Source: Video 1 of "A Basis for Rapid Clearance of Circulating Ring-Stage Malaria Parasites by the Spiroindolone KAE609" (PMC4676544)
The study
The authors expose human red blood cells carrying young (ring-stage) Plasmodium vivax or P. falciparum to KAE609, an inhibitor of the parasite sodium pump ATP4, or to artesunate. They then examine cell shape, deformability, passage through narrow gaps and parasite viability.

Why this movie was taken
It belongs to the microfluidic test, in which cells are pushed through a polydimethylsiloxane (PDMS) flow chamber with 2-µm openings that model the slits of the spleen. The sample is P. falciparum strain Dd2, ring stage, treated with 100 ng/mL KAE609 (2 h in the methods). About 5% of the red cells loaded are infected, so most are uninfected. The methods give a constant pressure gradient of 0.1 Pa/µm. It is a single transmitted-light view; no fluorescent marker is described for this assay. Frame interval, flow direction and scale bar are not given; the 2-µm openings are the only stated size.

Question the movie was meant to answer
How do red cells from a KAE609-treated, infected sample behave when they meet 2-µm openings under flow, and do individual cells differ?

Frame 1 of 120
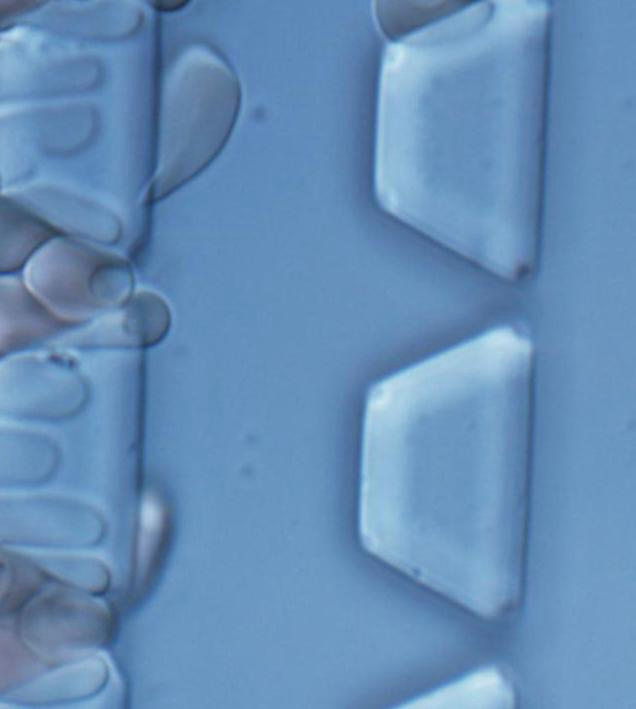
The system is a set of human red cells being forced to do what the spleen demands of them: fold and slide through a gap far narrower than their resting width of about 8 µm. A healthy cell manages this because its discoid shape carries spare membrane for its volume, its spectrin skeleton bends and recovers, and its haemoglobin stays fluid. Losing surface reserve by swelling towards a sphere, or stiffening, would make passage harder. KAE609 blocks ATP4, so the parasite can no longer expel sodium; the test is whether that disturbance also alters the host cell enough to hold it back.

The cells are already jammed at the first row of openings, packed and moulded against one another in the tapering mouths, while the next row is almost empty. That crowding and the taper suggest that flow runs from the packed side towards the open chamber. One rounded cell end bulges out at an exit and continues back into a pale body lying over the pillar, so it may be emerging above the pillar rather than through the slit. A teardrop-shaped cell beyond the pillar remains drawn out to a thin tail. Next to the exit, a small round profile overlaps a larger cell; it could be a separate body or a protruding lobe. Infection cannot be assigned from shape alone, since most cells here are uninfected.

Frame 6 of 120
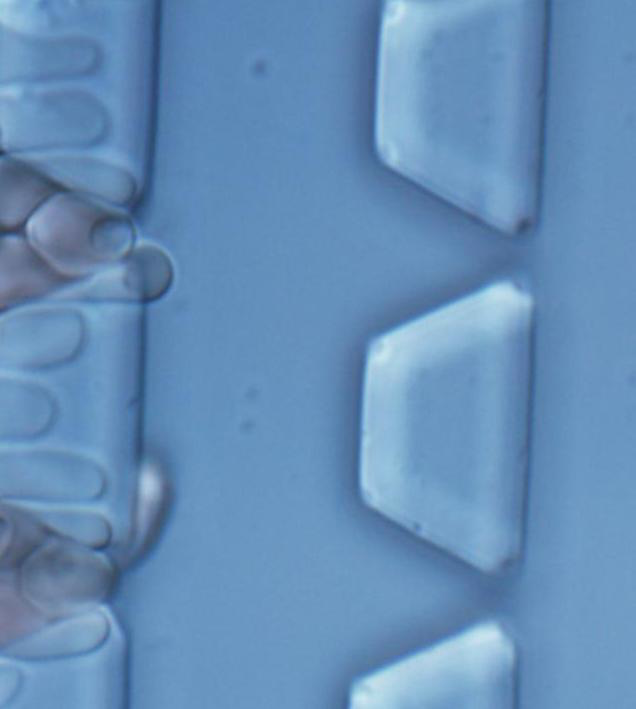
The cells differ in how firmly they are held: one has gone free while the jam stays put. The teardrop cell beyond the upper pillar kept its body and thin tail almost unchanged, then vanished between two consecutive frames, so the hold on it probably gave way suddenly and flow carried it off. The tail may have snagged on the PDMS or at the exit; whether it slipped free or broke cannot be seen. Such a tail probably forms by shear at nearly constant membrane area.

At the opening below, the rounded end stays out in the chamber without advancing, and the packed cells behind it, including the one with the small round profile, keep their positions relative to the pillars; the whole view has simply shifted. That cell is therefore stalled over this interval. Drug-induced swelling or stiffness could explain this, but so could adhesion or flow diverted around the plug.

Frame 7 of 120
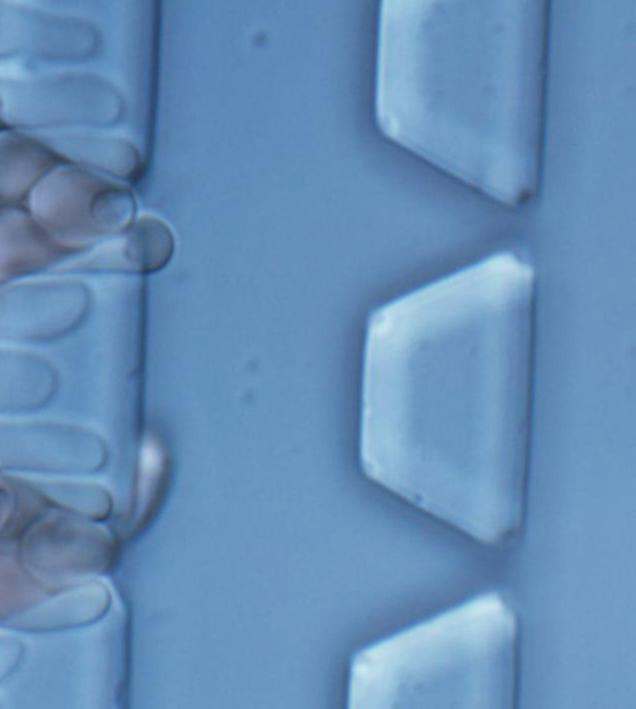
The main plug holds, but cells are probably creeping forward by a second route. The pale, round-ended profiles over the first row of pillars look like red cells flattened into a shallow gap between PDMS and the chamber surface; thinning shortens the light path through haemoglobin, which would explain their pallor. Just above the plugged opening, one such profile pushes its leading end towards the chamber, and one below advances slightly, while most neighbours stay put relative to the pillars. Uneven gap height, local pressure or cell deformability could each explain the difference; PDMS deformation is less likely but possible.

At the opening, neither the rounded end nor the cell with the small round profile advances. The rounded end continues back into its pale body over the pillar, consistent with emergence from this shallow gap rather than the 2-µm slit. At the lower exit, another tapered cell also stays tethered. None of this identifies infected cells.

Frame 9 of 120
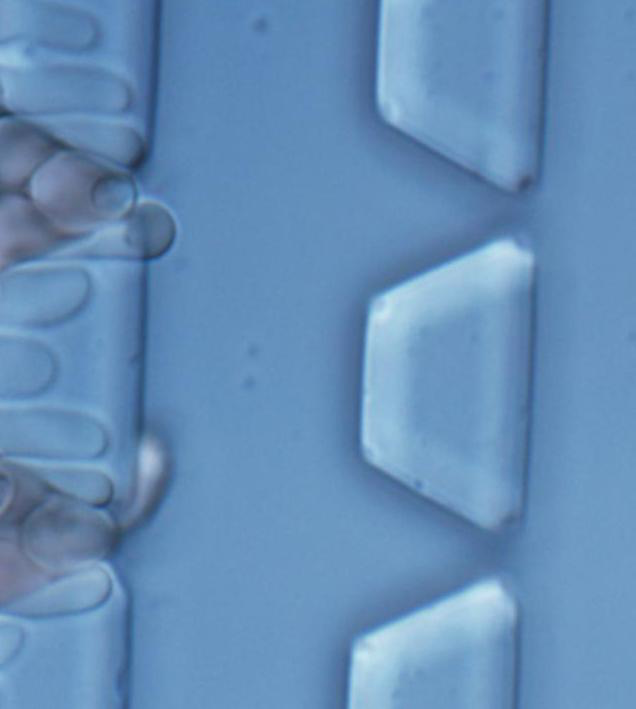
Some cells still get through quickly while others stay held. For a single frame, a blurred cell appears just downstream of the lower second-row opening, in line with that gap, and by the next frame flow has carried it out of view. It probably passed through that opening, though the passage itself falls between frames. It is not the tethered cell, which still hangs by its tail at the first row. Its position supports the inferred flow direction and shows that the plugs do not stop all traffic. Motion and defocus blur mean its length cannot be read as stretching.

Meanwhile, the pale, flattened profile just above the upper plug extends a little further over the pillar, with a smaller shift in the one next to it, so slow creep through the presumed shallow gap continues. The rounded end and the cell with the small round profile remain essentially stalled. These contrasts could reflect cell deformability, but also route, adhesion or local pressure, and the fast cell may simply be uninfected.

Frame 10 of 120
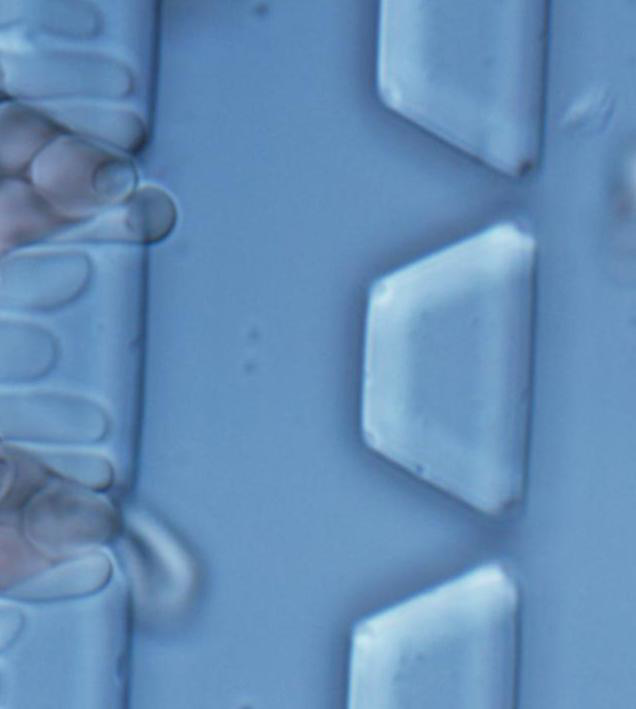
The cell tethered at the lower first-row exit has probably swung about its attachment without letting go. Its body lay alongside the upper pillar and now hangs beside the lower one, with its narrow end still at the same opening. Replacement by another emerging cell between frames is possible. If it is one cell, its tail acts as a flexible hinge, and the body, now hooked, bends readily. Such a reversal within one frame suggests that local flow changed sideways, perhaps as cells passed or neighbouring openings cleared or clogged. The tail could be gripped in the slit, pinned by the cells behind it or stuck to PDMS.

Two blurred cells have also appeared beyond the second row, so traffic continues, although their route is not visible. At the upper opening, the rounded end and the cell with the small round profile do not advance relative to the pillars, and no clear creep occurs above them. A bendable cell can therefore still be retained, so retention alone does not show stiffness.

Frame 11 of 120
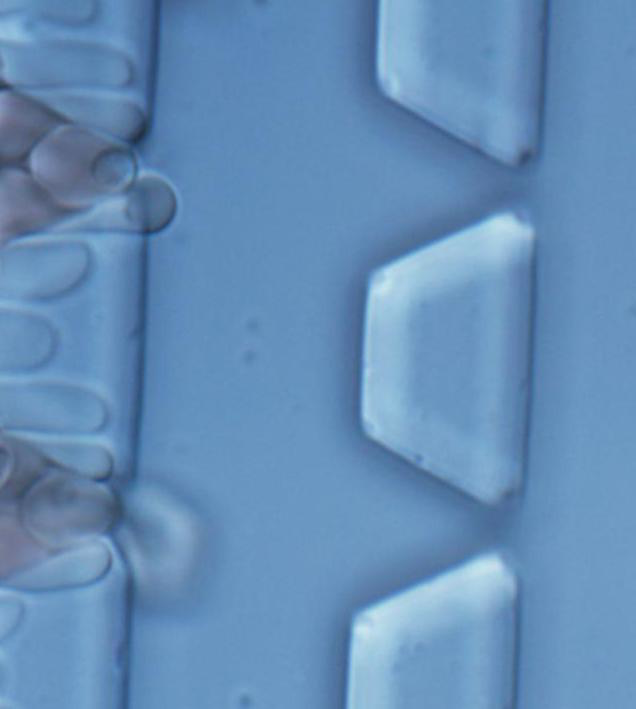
The tethered cell at the lower first-row exit stays attached, but its body probably turns or partly unfolds in the flow. The narrow, hooked outline of the last frame is now broader and fainter, while the attachment remains at the same opening. A red cell held at one point can flap or roll because its membrane bends easily. Some of the apparent widening may be defocus as the body tilts or moves in depth, so it does not show swelling. Whatever holds the tail still outlasts the drag on the body.

At the upper opening, the rounded end, the cell with the small round profile and the pale flattened cells keep their places relative to the pillars. The two cells beyond the second row have left the view, and no new cell appears there. Flow therefore probably continues past the retained cells, but this single step cannot separate stiffness from adhesion or low local pressure.

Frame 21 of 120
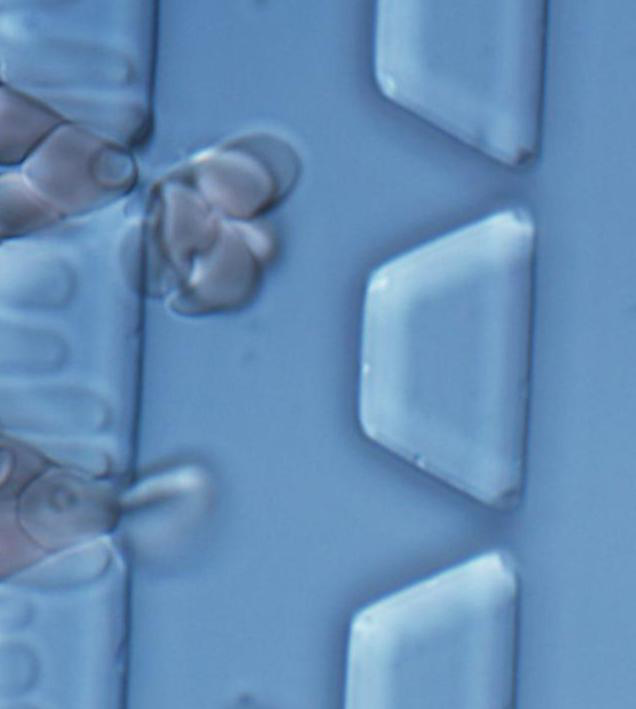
The upper exit releases its longest-held cell and, one step later, a whole clump. The rounded end stays put until the last two steps. Then it and its pale body over the pillar give way to a single broad cell in the chamber, ragged on the side facing the slit, probably the same cell come free and unfolded. By the next frame several cells press on one another there. They may adhere or interlock, and their source, whether plug, pillar gap or elsewhere along the row, is unseen. The cell with the small round profile remains lodged.

Before this, a brief change of focus sharpens the pale profiles while the pillar rims blur, so these cells lie at another depth, as a shallow gap would place them. Their later fading need not mean that they or the PDMS moved. Meanwhile, blurred cells drift past the upper pillar, cross the upper second-row opening folded and are gone by the next frame, while the lower tethered cell swings up, down and up again without detaching. Release may thus depend on neighbours and channel geometry as well as cell deformability.

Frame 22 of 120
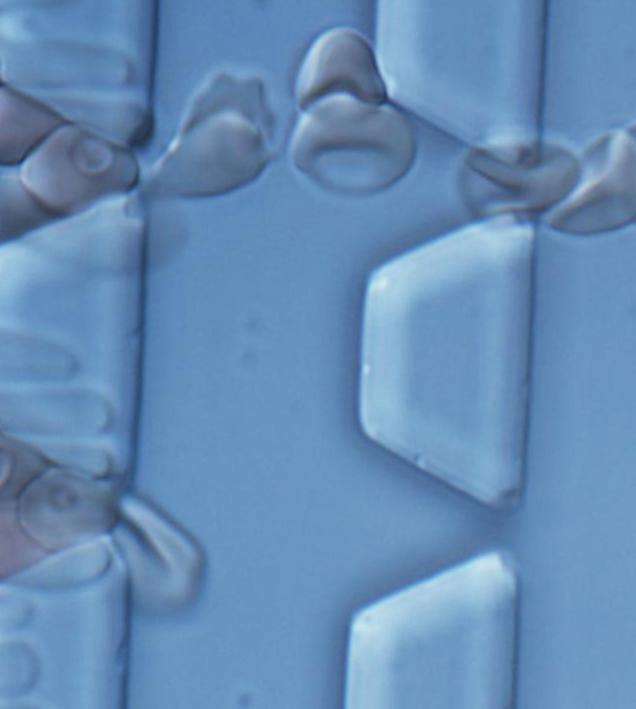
The clump comes apart, so contacts between its cells were probably weak or mechanical, which weakens my suggestion that they adhere. Loosely grouped red cells now lie between the upper exit and the second row, and others are in and just beyond its opening. They are probably the clump's members strung out by flow, though new arrivals cannot be excluded. The cell in that opening is folded, while one upstream shows a smooth central hollow: spare membrane lets such cells bend. A tapered cell beside the exit points its narrow end back to the slit, as if just emerged or still held; the thin, scalloped part overlying it may be a fold of the same cell or a crumpled neighbour.

A pale profile upstream on the pillar has gone and a faint one overhangs its edge, consistent with release through the shallow gap. The plug remains, but the small round profile has shifted back within its larger cell, making a fixed lobe less likely than a separate body or movable bulge. The lower tethered cell swings down, still attached.

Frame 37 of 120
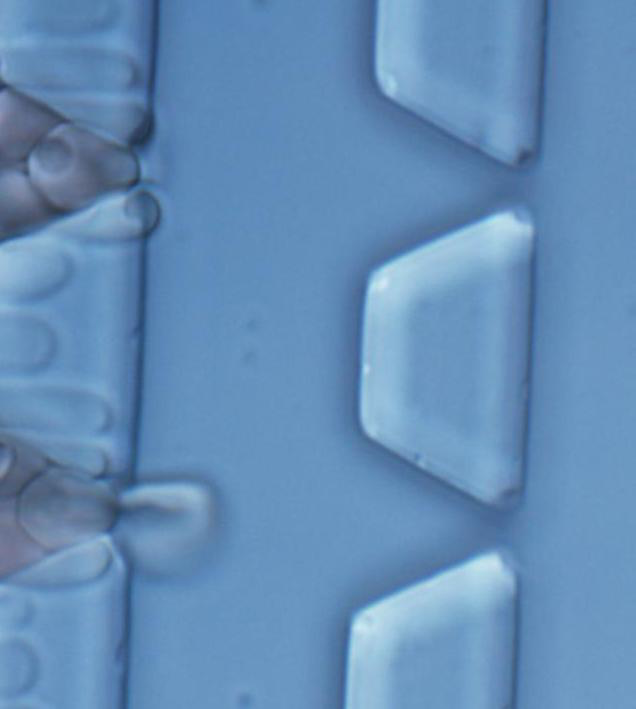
The upper exit empties and is then reoccupied, so holding and release repeat at one site. The last stragglers of the clump first cross the upper second-row opening, folding as they pass, and are carried out of view. The tapered, scalloped cell proves to be a single one: it opens into a broad, thin sheet with a jagged edge, still drawn to a point at the slit, which swings below the exit and is then gone. Scalloping could be membrane wrinkling under uneven load or crenation. Its small bright spots do not establish infection.

A rounded end, continuous with a pale body over the pillar, overhangs the edge beside that exit for one frame, draws back, then returns and stays put. Together with rearranged pale profiles behind it, this supports a shallow-gap route. In the plug, the small round profile moves further back early on, then rests there, favouring a movable body or bulge.

At the lower exit, the tethered cell curls, swings up and then trails downstream without detaching. A folded cell briefly reaches the lower second-row opening, so some traffic persists.

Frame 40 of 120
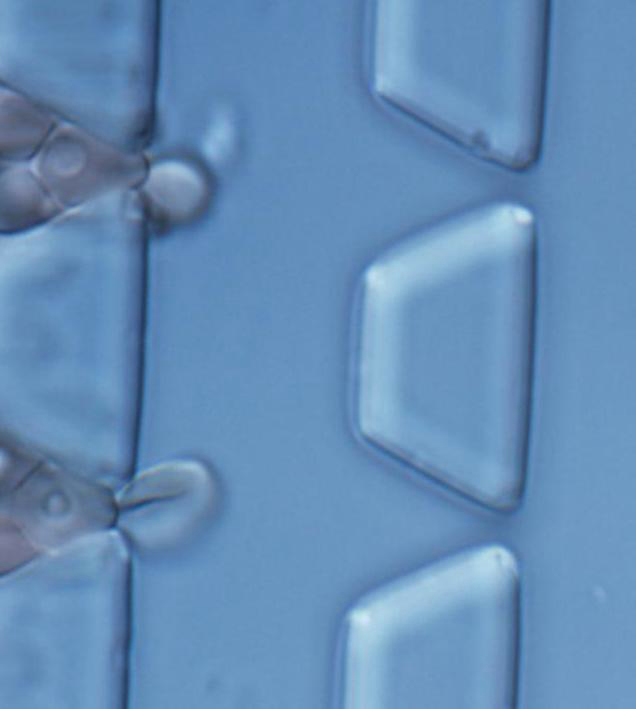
A new cell, or part of one, comes out at the upper exit while the plugged cell behind it stays put. A short protrusion shows first; by the next frame a smooth, round body sits against the slit, with a faint fragment or cell beyond it. Membrane and cytoplasm were probably squeezed through and rounded up once confinement ended. The body is smaller than the plugged cell, so it could be a leading lobe still joined to that cell, a detached fragment or a small spherical cell; roundness alone does not show drug-induced swelling.

The pale cells over the pillars sharpen and then fade together as focus shifts, so they have not necessarily moved. This again fits their lying at another depth.

The plugged cell at the lower opening again shows a small round profile, which comes and goes with focus and may be a dimple, vacuole or parasite. Beyond it, the tethered cell tilts upward, folded along a sharp crease, still held.

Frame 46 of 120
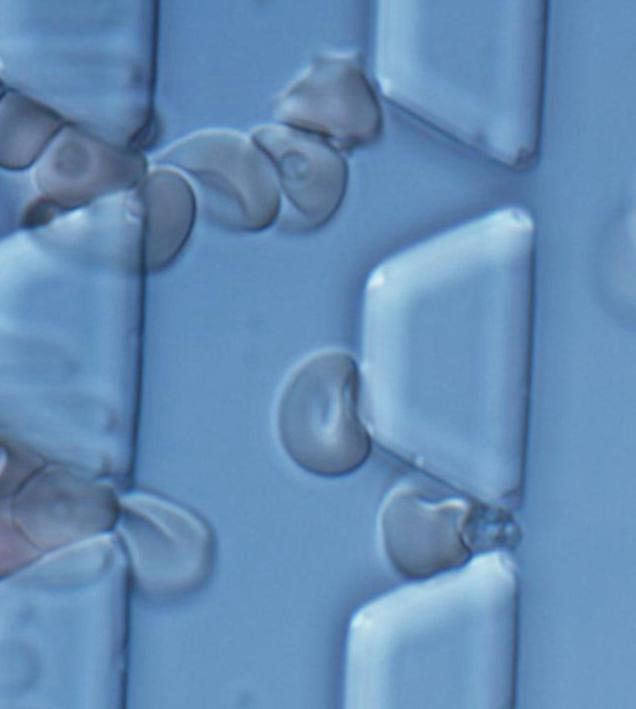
The upper exit releases cells in a burst, although the plugged cell with the small round profile stays lodged. First, a broad, thin cell replaces the earlier round body, probably because that lobe's cell emerged and unfolded, which makes a small spherical cell less likely. A second cell joins it, the pair hardly changes for a step, then several folded or crumpled cells fill the chamber, with neighbours in the plug rearranged. A new rounded end continuing over the pillar again favours a shallow-gap bypass. One freed cell now shows a central hollow, so it keeps spare membrane after passage.

The faint fragment I left open earlier was probably the ragged particle that drifts to the lower second-row opening and lodges there. A red cell then stalls behind it with its front indented, so debris can retain a bendable cell. The tethered cell swings down, still held. The ring-like profile in another released cell could be a dimple or parasite.

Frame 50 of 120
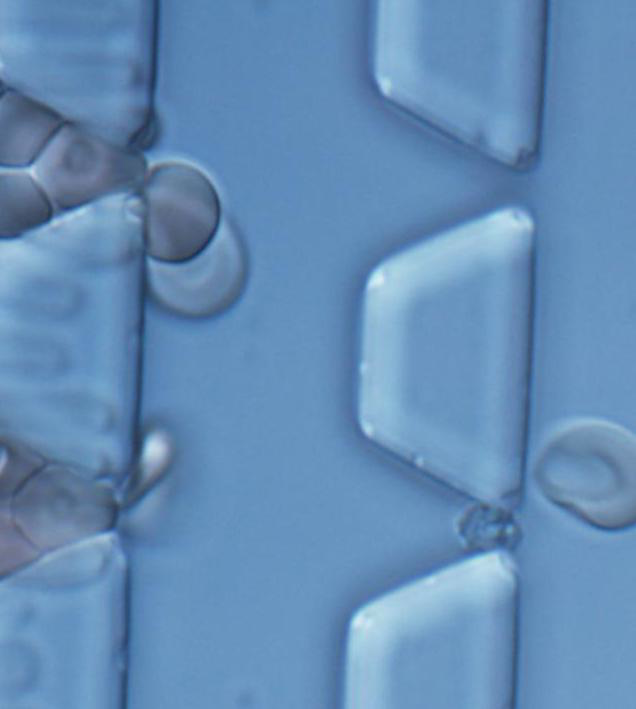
Red cells bypass a clogged opening by crossing over the pillar, the clearest support yet for the shallow-gap route. The hollowed cell reaches the debris-blocked second-row opening and queues behind the indented cell. It then spreads across the pillar's corner, pale where confined and dark at both free ends, and emerges downstream as a hollowed disc, so its membrane and skeleton recover well. The indented cell squeezes beside the debris and is gone a frame later by an unseen route; the debris delayed it without holding it permanently.

At the upper exit, the overhanging cell comes clear of the pillar and rounds into a compact, dark profile that stays put. It may be thicker and closer to spherical, as swelling would make it, but folding or tilting could look similar. A thin cell, probably tethered there, swings up and then down. The lower tethered cell also flips up, suggesting a shared change in flow. The plugged cell with the small round profile stays lodged.

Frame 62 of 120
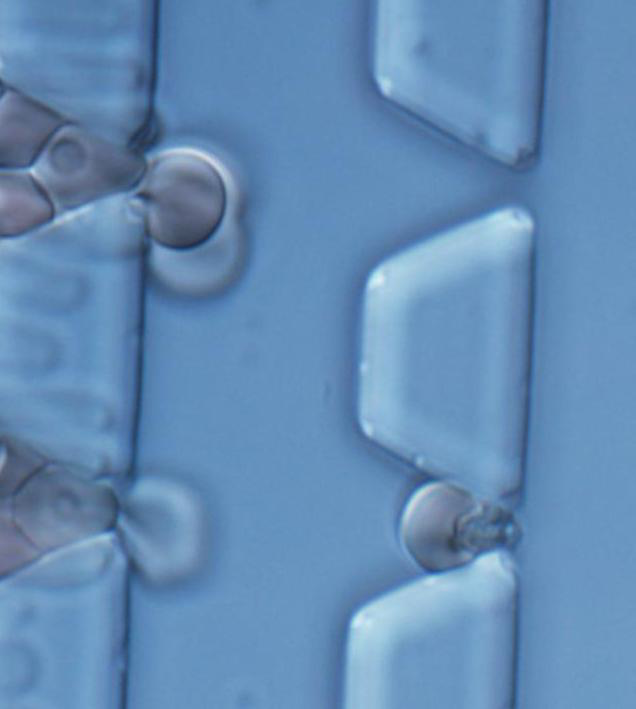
Two kinds of holding now contrast at the upper exit. The compact, dark cell keeps its round outline and its place at the pillar corner, narrowing to a short point there, so it is probably tethered as well. The thin cell behind it swings repeatedly and bends freely. It and the lower tethered cell dip and rise together once; midway both swing down, the lower one step after the upper, as folded cells pass near the upper second-row pillar. This strengthens the case for shared changes in flow, perhaps set by cells or clogs elsewhere.

A folded cell then appears in the middle of the chamber, between the two exits. Probably the same cell drifts across as a hollowed disc to the lower second-row pillar and lodges at the debris-blocked opening, dark and compact with its front indented. If so, an ordinary disc can look dark and rounded once folded or tilted, which weakens roundness alone as evidence of swelling at the upper exit. The compact cell's constant shape still leaves swelling possible.

The plugged cell stays lodged, while its small round profile sharpens and shifts slightly upstream inside it, again favouring a movable body or bulge.

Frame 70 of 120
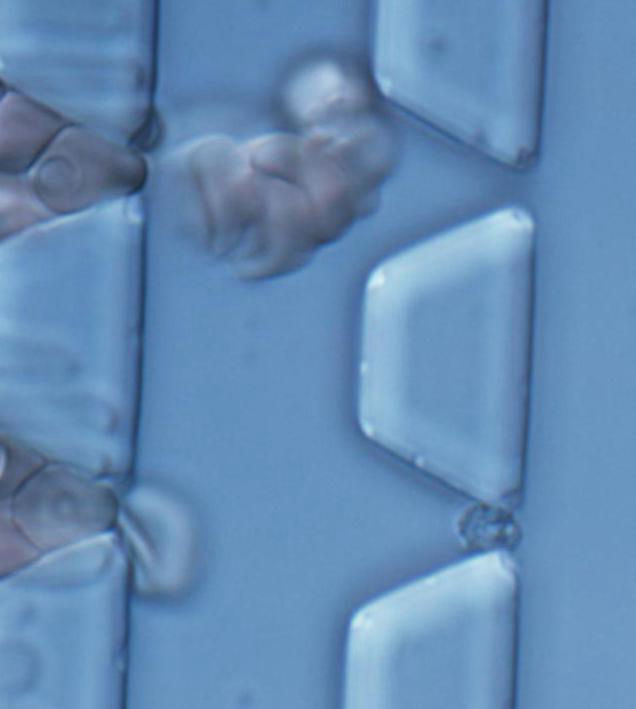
The upper exit lets go in another burst after a long hold, while the lower exit keeps its tethered cell. The compact cell first keeps its smooth outer curve, but a crease deepens at its base near the slit. It can therefore fold locally, which weakens the fixed shape I cited for swelling, though a second cell pressing there could look similar. Then, in one step, the compact cell leaves the exit and a clump of folded cells fills the chamber, covering the place where a thin cell hung, so that cell may or may not have gone too. The pale cells over the pillar smear and thin out, so some of the clump probably came through the shallow gap during a local pressure change. The plugged cell stays, but its blunt tip now sits clear at the slit and its small round profile shifts back.

At the second row, the indented cell is caught straddling the debris, with rounded ends on both sides, and is then free downstream, angular and folded. This is direct evidence that a bendable cell can pass a partly blocked opening.

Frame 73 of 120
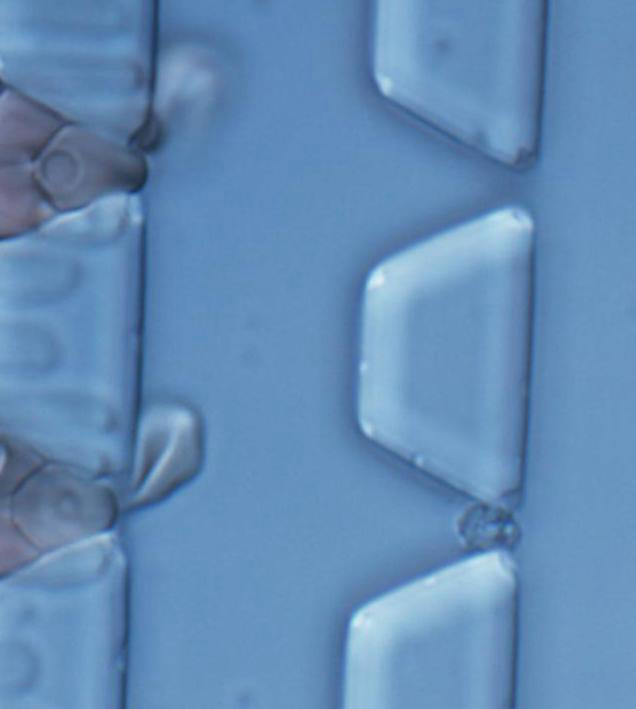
The freed cells cross the second row in a few steps, supporting the view that the clump was a loose, mechanical grouping of bendable cells. It strings out straight away: leading cells squeeze through the upper second-row opening and emerge folded, while two trailing cells bend into cups and then separate with clear hollows. That shape needs spare membrane, so neither looks swollen. All are gone a step later; the last two leave by an unseen route.

While cells fill that opening, the trailing pair shifts down around the pillar corner and both first-row tethered cells trail the same way. Once it clears, both tethered cells flip up. Transient clogging therefore probably redirects flow between openings, although distant clogs could contribute.

The tethered cell at the upper exit is faint and out of focus, so it hangs at a different depth; it may be the thin cell that was there before the burst, or a new one. Both plugged cells stay lodged, one with its small round profile, so retention still differs sharply between neighbours.

